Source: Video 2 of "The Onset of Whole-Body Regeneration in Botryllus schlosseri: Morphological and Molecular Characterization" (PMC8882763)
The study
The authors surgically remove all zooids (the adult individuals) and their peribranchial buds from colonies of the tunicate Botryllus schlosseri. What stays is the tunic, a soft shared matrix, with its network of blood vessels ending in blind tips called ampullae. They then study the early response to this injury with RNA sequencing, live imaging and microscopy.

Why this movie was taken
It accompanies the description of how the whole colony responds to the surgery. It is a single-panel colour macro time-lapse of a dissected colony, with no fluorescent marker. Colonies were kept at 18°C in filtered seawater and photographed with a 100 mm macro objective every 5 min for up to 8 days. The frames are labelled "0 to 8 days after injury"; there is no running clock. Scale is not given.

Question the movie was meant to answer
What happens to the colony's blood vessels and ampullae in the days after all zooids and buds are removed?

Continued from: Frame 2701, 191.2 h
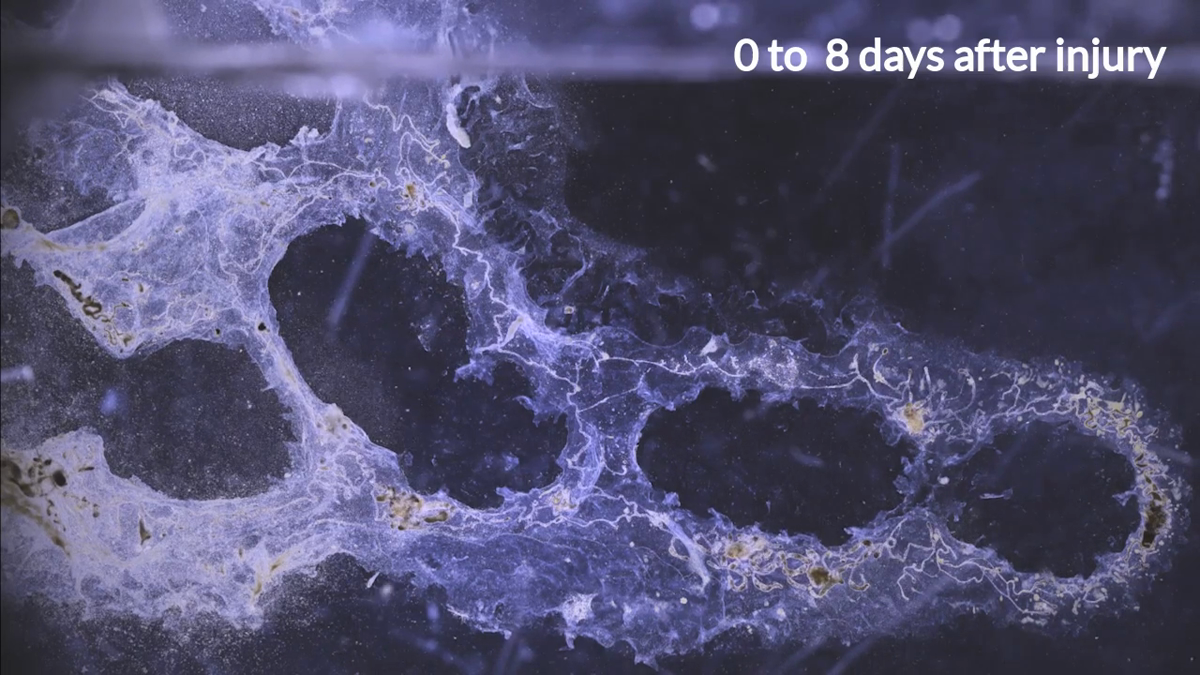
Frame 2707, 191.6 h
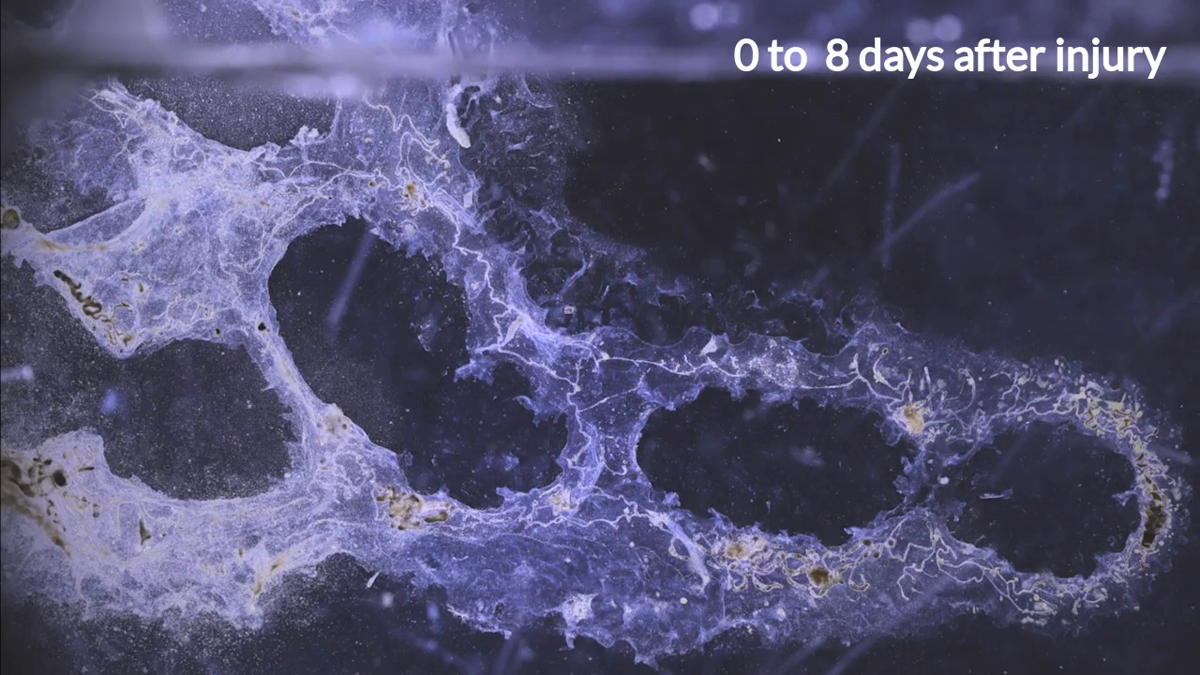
The vessels and tunic do not measurably change over these last roughly 20 minutes. Toward the tip, the winding tubes, small hooked ends and lobed, pigmented body beside the elongated gap keep their paths, calibre and spacing, and so do the dark-filled tube at the extreme tip and the looped one beside the older stump. Only loose specks over the bare substrate differ, as expected for particles drifting in the water.

This stillness fits regression, growth and pigment redistribution that take many hours to show, and it gives no sign of rapid contraction or tearing at the end of the record. Some vessel ends near the tip still form tiny bulbs, probably shrunken remnants of ampullae, so the network has not wholly disintegrated. Their persistence does not establish living epithelium or blood flow, and no heartbeat could be caught in the lobed body at this sampling. The gaps remain open, and no fusion is resolved.

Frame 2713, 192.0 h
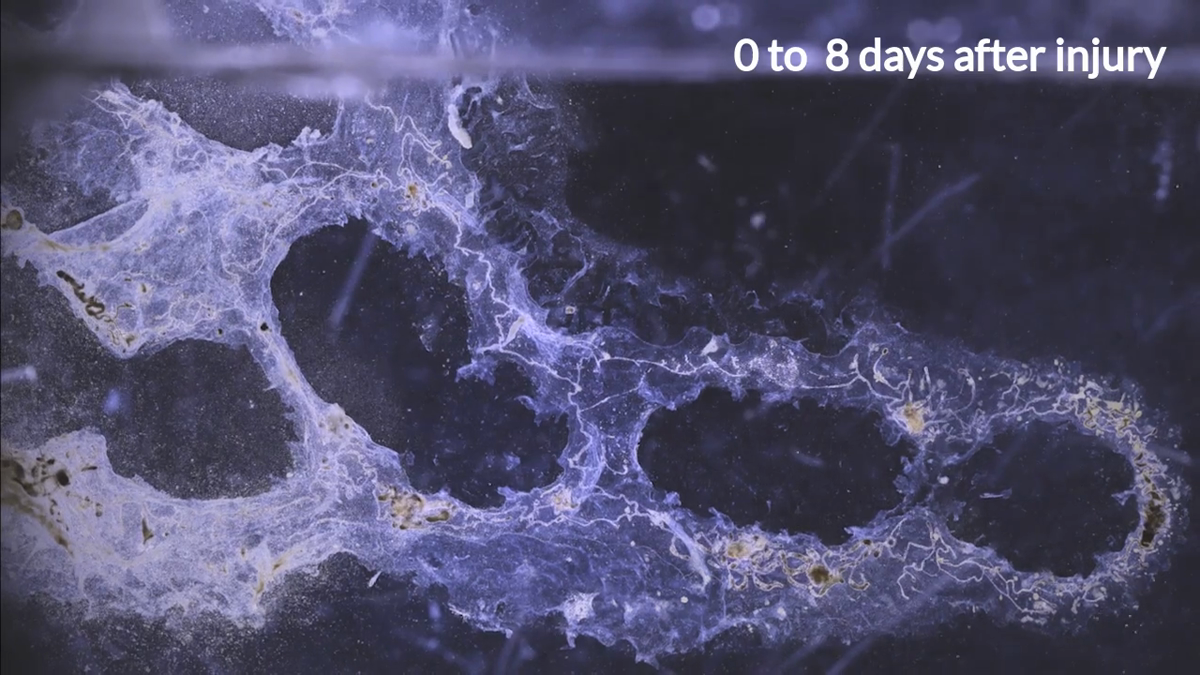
The vascular network holds still through these last roughly 20 minutes, so the record ends without contraction, fusion or tearing. On the older side, the looped pigment-filled tube beside the stump, the compact deposits on the narrow bridge and the fine threads around the opened bay keep their form and relative positions. The slight displacement there belongs to a uniform rescaling of the whole scene, probably a change in water level, and not to tissue movement. The winding tubes toward the tip also keep their paths, as does the lobed body at the junction before it.

What does change is loose material: a small fragment appears in the large gap, and a strand among the tatters outside it becomes more distinct. Drifting or water-shifted debris explains this better than tissue growth.

The network therefore ends day 8 as a thinned, partly faded remnant in open, unhealed tunic, but it still holds compact pigmented bodies. The one before the tip is probably a regenerating zooid; its internal anatomy and heartbeat are not resolved, and slow regression elsewhere could continue below this scale.

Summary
The colony's vessels are contractile epithelial tubes embedded in tunic and normally perfused by zooid hearts. With zooids and buds gone (0 h), plump, spaced ampullae still faced outward. By 2.5 h the network was drawing inward. By 20.8 h the flank ampullae had folded into cords, and by 34.8 h the tip had joined them. The tunic held its outline meanwhile, so vessels moved through or deformed within their matrix, probably by contraction plus passive recoil.

From about 35 to 95 h, shrinkage replaced retraction: ampullae narrowed into winding threads, probably through blood loss and epithelial regression. As the cords loosened, compact bodies emerged among them, first a pale rounded one at the junction just before the tip (about 47 h). It enlarged into a lobed, pigmented mass, mainly between 95 and 144 h, and then levelled off. Two more grew in the opposite cord beside the elongated gap. They are probably regenerating bodies. From about 120 h, older-side vessels faded into hazy tunic while simpler tip-ward lines persisted, though particles hid some threads.

Weakened tunic then failed abruptly, with an outer strip lost at 148.7 h and a bridge by 167.4 h, probably during water changes. Several small whole-scene jumps, such as those at 68.8, 95.6 and 192 h, are changes of view and not tissue movement. At 192 h a thin, partly faded network remained in unclosed wounds, still carrying the lobed body.

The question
After zooid and bud removal, the ampullae retract, crowd into cords around the gaps, bend, and then thin into winding tubes, while the vascular mesh simplifies to fewer persistent lines around a few growing bodies. The movie answers the question clearly for this gross remodelling in one colony. Compare 0 h (separate plump ampullae), 34.8 h (compact cords), 59.0 h (first rounded body), 95.2 h (thin loops), 144.0 h (lobed pigmented masses) and 192.0 h (a sparse remnant with the body in place).

The answer is only partial for mechanism and outcome. Blood flow, vessel fusion, cell death and the anatomy of the growing bodies cannot be resolved, and there is no uninjured control. Companion enlargements of this same colony follow the bodies at higher magnification, which supports reading them as regenerating tissue, but not that any became a functional zooid.

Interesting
First, the body before the tip appears, in a companion enlargement, to start as a pale scrap on the gap edge that the retracting ampullae gather around. Leftover tissue outside the vessels may therefore seed regeneration, with vascular retraction bringing blood vessels to it. I am fairly sure of the growth; continuity with the scrap is harder to follow through the dense cord. Labelling such fragments, or removing them, and tracking the outcome would test it.

Second, the bodies diverge after about 149 h: the one before the tip holds its size, while in the opposite cord one pales and its neighbour darkens into a compact lump. They may compete for a shrinking blood supply, or some may be failing. The divergence is visible; its cause is a guess. Heartbeat imaging and cell-death staining of each body would help.

Third, dark material spreads and distends a tube at the extreme tip (from about 144 h) and forms a looped tube beside the older stump. Pigment cells may be migrating, or be squeezed along surviving lumens into dead ends. Redistribution is likely; its cause is uncertain. Tracking labelled cells while blocking vessel contraction would separate these.

